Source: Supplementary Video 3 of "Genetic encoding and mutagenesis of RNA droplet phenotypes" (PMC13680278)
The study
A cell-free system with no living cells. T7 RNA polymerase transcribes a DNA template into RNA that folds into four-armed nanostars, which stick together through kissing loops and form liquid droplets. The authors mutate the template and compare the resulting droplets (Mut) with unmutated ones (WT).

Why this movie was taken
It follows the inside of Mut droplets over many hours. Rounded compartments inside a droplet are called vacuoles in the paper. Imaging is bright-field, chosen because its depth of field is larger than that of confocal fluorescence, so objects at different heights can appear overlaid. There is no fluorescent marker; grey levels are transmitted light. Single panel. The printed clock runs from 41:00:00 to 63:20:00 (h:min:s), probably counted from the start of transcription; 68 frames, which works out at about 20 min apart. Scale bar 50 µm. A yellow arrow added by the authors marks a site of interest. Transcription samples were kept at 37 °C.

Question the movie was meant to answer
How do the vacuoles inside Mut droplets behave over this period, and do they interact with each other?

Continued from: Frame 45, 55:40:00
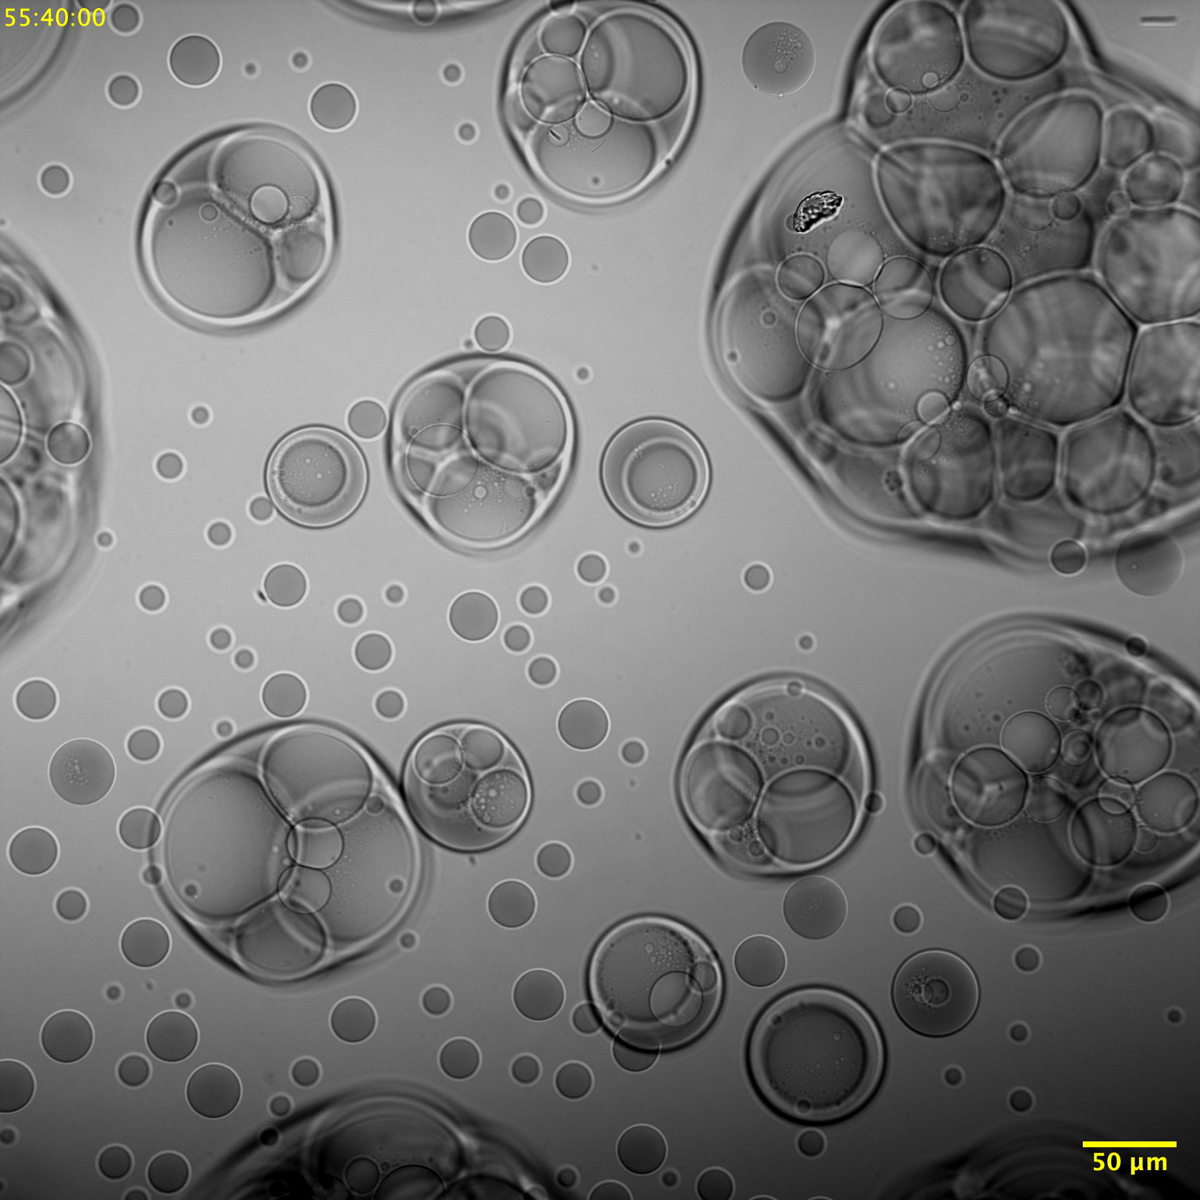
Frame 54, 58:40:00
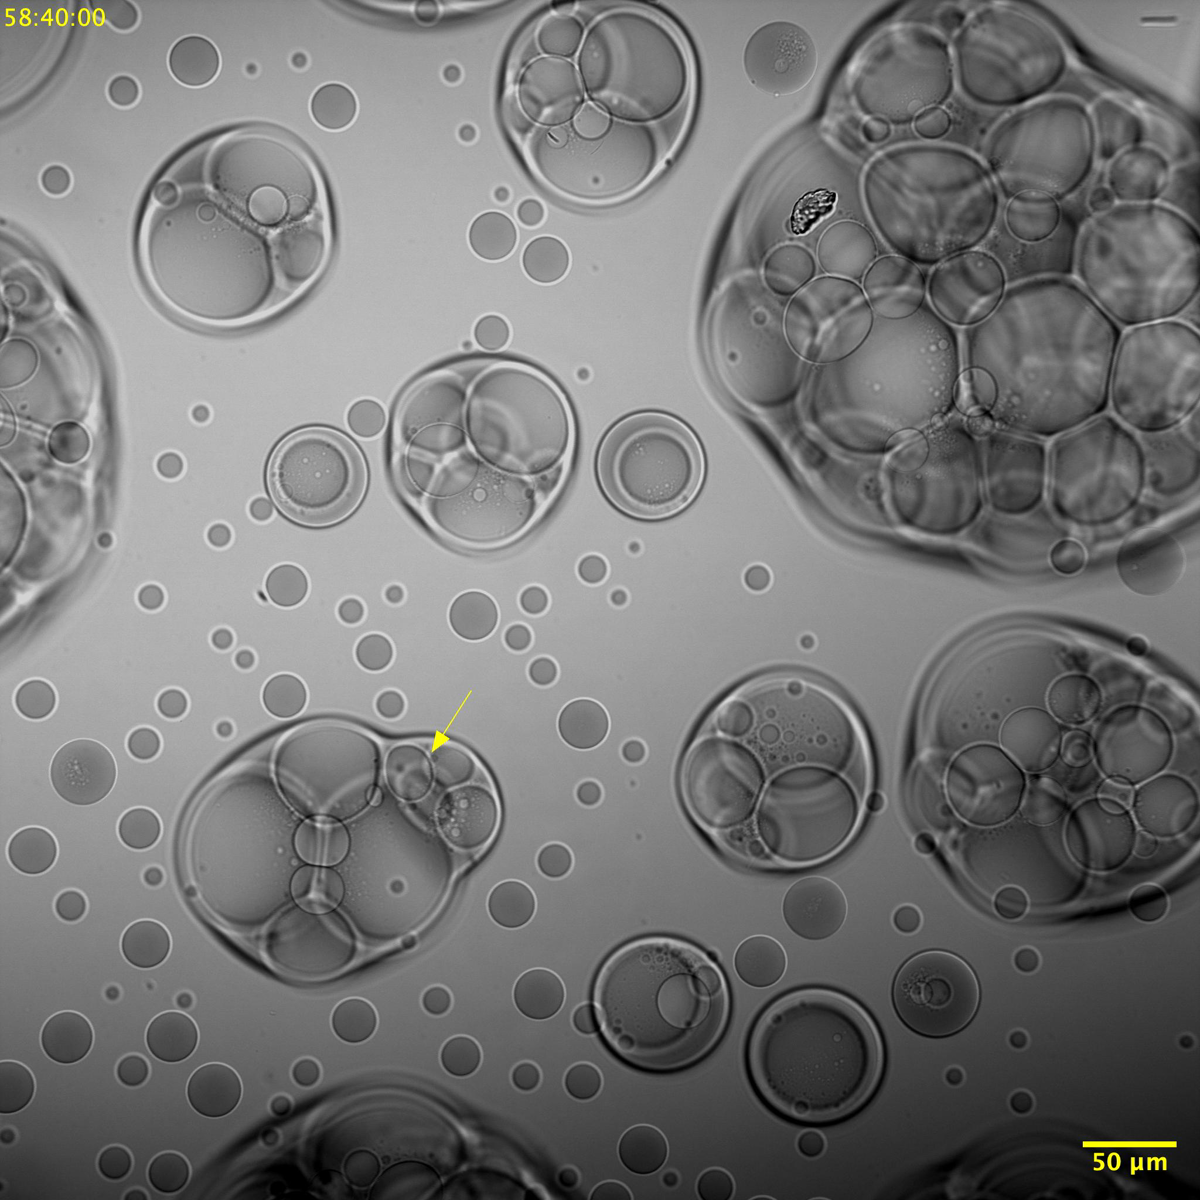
The RNA-rich phase still flows at 58 h: the droplet formed by the earlier 50-µm pair, still separated from its larger neighbour by a film at 57:00, has an open neck by 57:40. At 58:40 their junction spans about 80 µm. More than two hours of contact before rapid opening fits slow drainage of the solution film, then surface tension pulling material into the neck. At the site the authors mark, vacuoles from the smaller droplet crowd against those of the larger one; their outlines stay distinct, so RNA-rich walls probably still divide them.

In the giant, two vacuoles merge. Overlapping circles at 56:00 become a two-lobed body at 56:20, a pear at 56:40 and an oval by 57:00, a sequence that depth overlap would not produce. Beside another large vacuole, a pale round body shrinks from about 17 µm and vanishes by 56:40; it was either a small vacuole draining into the large one or a nested droplet absorbed by the wall.

Near the bottom, a vacuolated droplet engulfs a small uniform one around 56:00, and its vacuoles then shift, probably carried by the added RNA.

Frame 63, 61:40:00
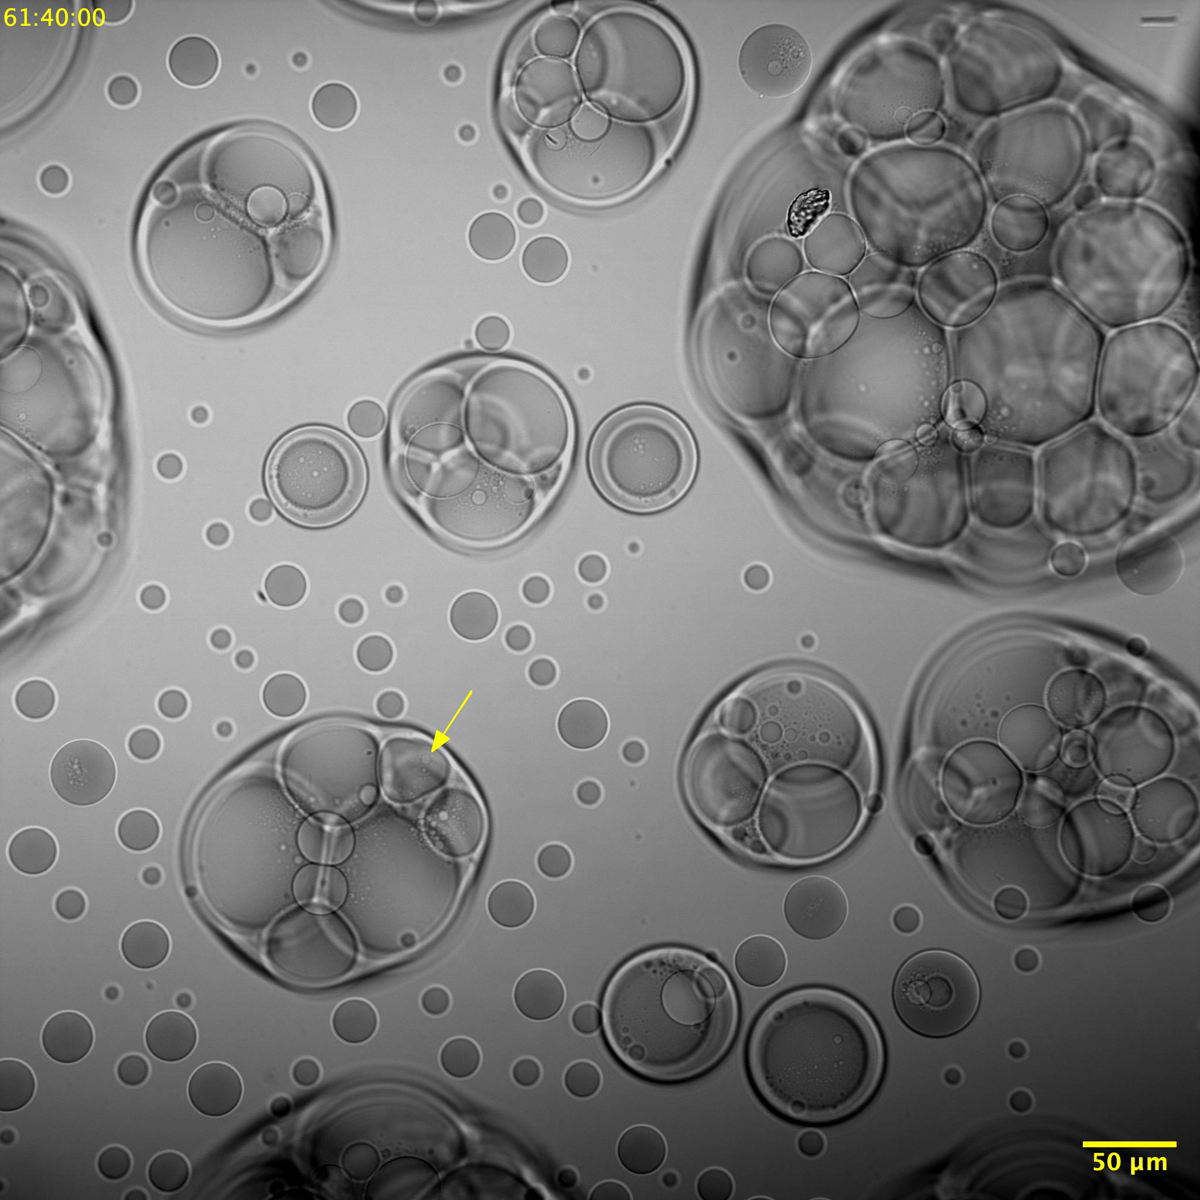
The RNA-rich wall between two small vacuoles at the marked site now ruptures, and the compartments merge. They are still divided at 61:00, share one outline with a notch at 61:20, and by 61:40 form a single angular vacuole about 35 µm across. Hours of crowding followed by a change within 20 min fit slow thinning of a viscous wall, then quick rupture, which lowers the internal interface area. The notched stage makes depth overlap an unlikely explanation. The angular shape suggests that neighbours still press on the new vacuole. Walls toward the larger droplet's vacuoles persist, so the merger seems to involve compartments from the same parent.

Meanwhile surface tension removes the notch between the two parents, and their shared body shortens from about 174 to 165 µm as it rounds up.

The giant relaxes outward slightly with its main vacuoles and clump retained. In the droplet at the left edge, a round body of about 20 µm that resembles the free uniform droplets fades to an arc and disappears between about 59:40 and 61:40, probably absorbed. Isolated droplets keep their arrangement.

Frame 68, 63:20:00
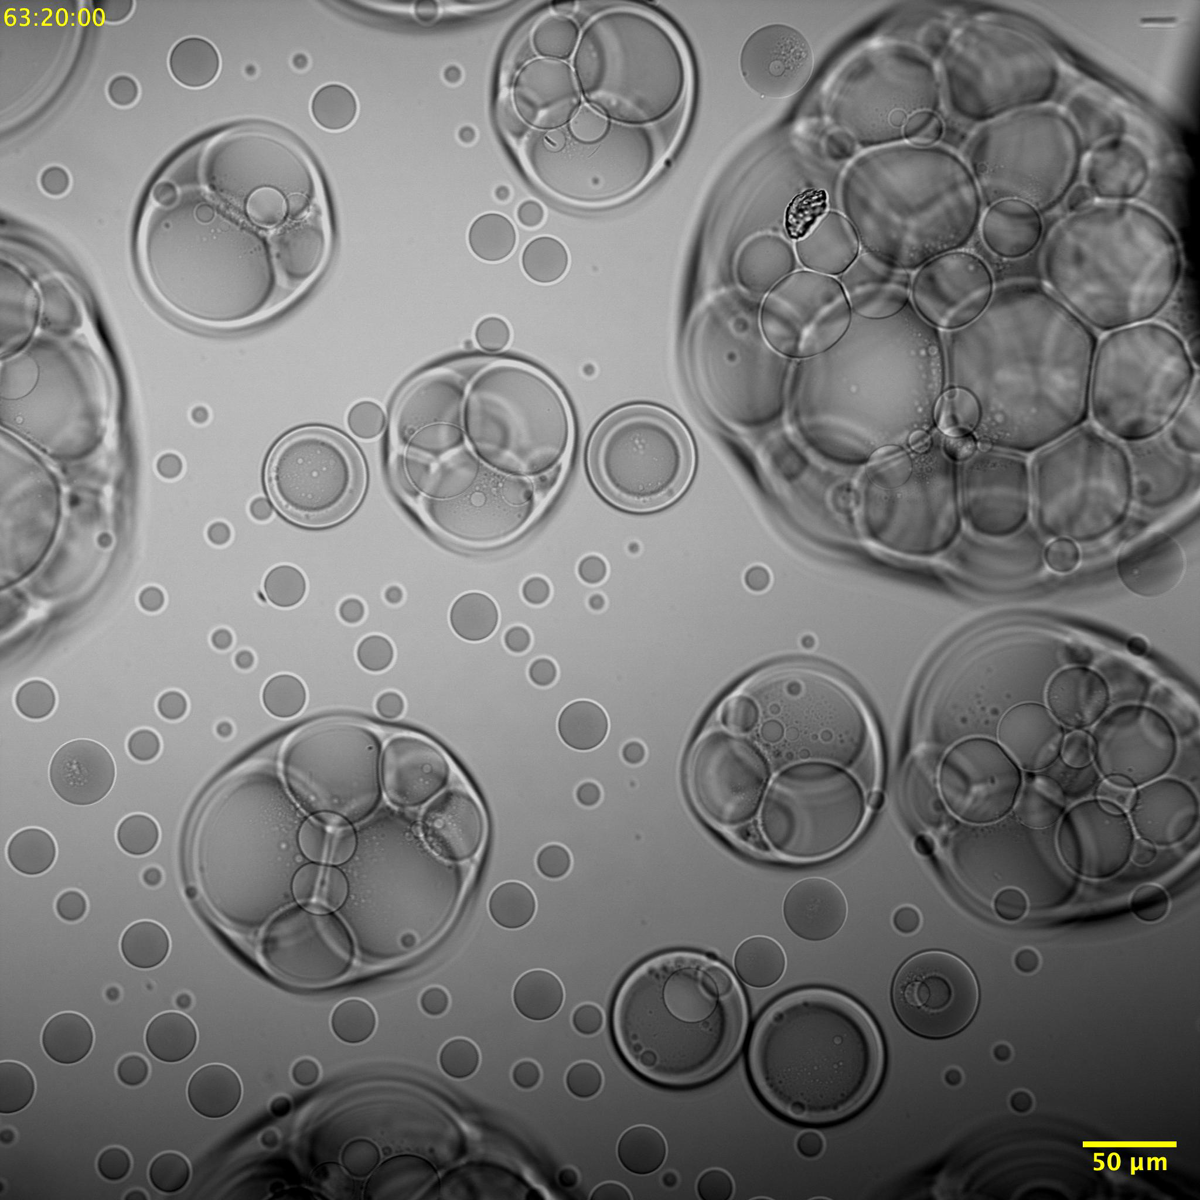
The merged vacuole at the marked site stays single through 63:20, and its angular outline smooths. No dividing wall reappears, so the RNA film has been lost for good, and surface tension probably drives the rounding while packed neighbours still deform it. The other main walls in that fused droplet hold, and its length stays near 165 µm, so outer relaxation has slowed. A pale body of about 10 µm at the upper vacuole's wall fades to an arc by 62:20 and is gone by 62:40; it may be another small vacuole opening into a larger one, or a nested droplet being absorbed.

Near the bottom, two vacuolated droplets come into contact, with outlines still distinct, so fusion is not shown. The giant's vacuoles shift together by only about 4 µm.

Over the whole movie, vacuoles interact: they press together, share walls and sometimes merge, mostly in droplets that have fused. They also grow without merging. In one isolated droplet the single vacuole has widened steadily from about 31 to 39 µm since 41 h while the droplet widened from 53.5 to 56 µm, so the vacuole probably takes up solution and the RNA shell stretches around it.

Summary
T7 RNA polymerase makes RNA nanostars that bind through kissing loops, and the resulting RNA-rich liquid encloses vacuoles, probably of dilute solution. At 41 h, small droplets are mostly uniform, while large ones are packed with vacuoles. Until at least 57:40 the RNA-rich phase flows enough for large droplets to fuse. Two large pairs relax together by 44:00, the clump-bearing droplet joins the giant by 46:40, and another vacuolated droplet joins it by 52:40. Two 50-µm droplets open a neck by 51:00, and their product joins a larger neighbour by 57:40. Surface tension probably drives fusion, with viscosity slowing relaxation in larger bodies. Fusion crowds vacuoles together, and walls then rupture: in the lower-right droplet by 44:40, beside the clump's vacuole by 48:00, inside the giant by 52:40 and again by 56:20, and at the marked site by 61:20. Most walls survive, leaving a foam-like packing at 63:20. Several small droplets touching larger ones are absorbed. Vacuoles in isolated droplets persist and slowly grow.

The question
Mut vacuoles persist for 22 h, move with their droplets, press against one another after fusion, and do merge. Four mergers pass through a joined, notched or pear-shaped outline before rounding: 44:20 to 45:20, 47:40 to 48:20, 56:00 to 57:00, and 61:00 to 61:40 at the marked site, which the authors' caption also calls fusion of two small vacuoles. Depth overlap would not produce that sequence. A fifth, in the giant between 52:20 and 52:40, is seen only before and after. One oval vacuole in the lower-right droplet dwindles between 44:40 and 46:00, but whether it empties into a neighbour or outside is not visible. In related DNA nanostar droplets cut by enzymes, vacuoles burst at the droplet surface (PMC10275875); no such burst is clearly seen here. Without WT droplets, the movie cannot tie this behaviour to the mutations.

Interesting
First, waiting and opening have very different timescales. The marked pair of droplets touch for more than two hours and then open within about 40 min; the vacuoles crowded there also wait hours, then join within 20 min. Film drainage probably sets the wait for both outer contacts and inner walls. The timing is clear; the cause is a guess. Labelled RNA, faster frames and confocal imaging of film thickness could test it.

Second, vacuoles grow without merging. In two isolated droplets the single vacuole widens steadily, from about 31 to 39 µm and from 48 to 54 µm, while the estimated RNA shell volume changes by only about 5% or less. Meanwhile all 54 free uniform droplets followed narrow slightly, by about 0.9 µm at the median size, proportionally most in the smallest. Solution entering the vacuoles is likely; RNA loss from small droplets is less certain, since focus drift could contribute. Labelled RNA and calibrated focus would test both.

Third, a vacuolated droplet near the bottom keeps its arrangement until about 55:00. It then shifts and its vacuoles rearrange as it engulfs a small droplet around 56:00. The coincidence suggests that absorption stirs the interior, but turning in depth could look the same, so confidence is moderate. Three-dimensional imaging of labelled small droplets added to vacuolated ones could decide.

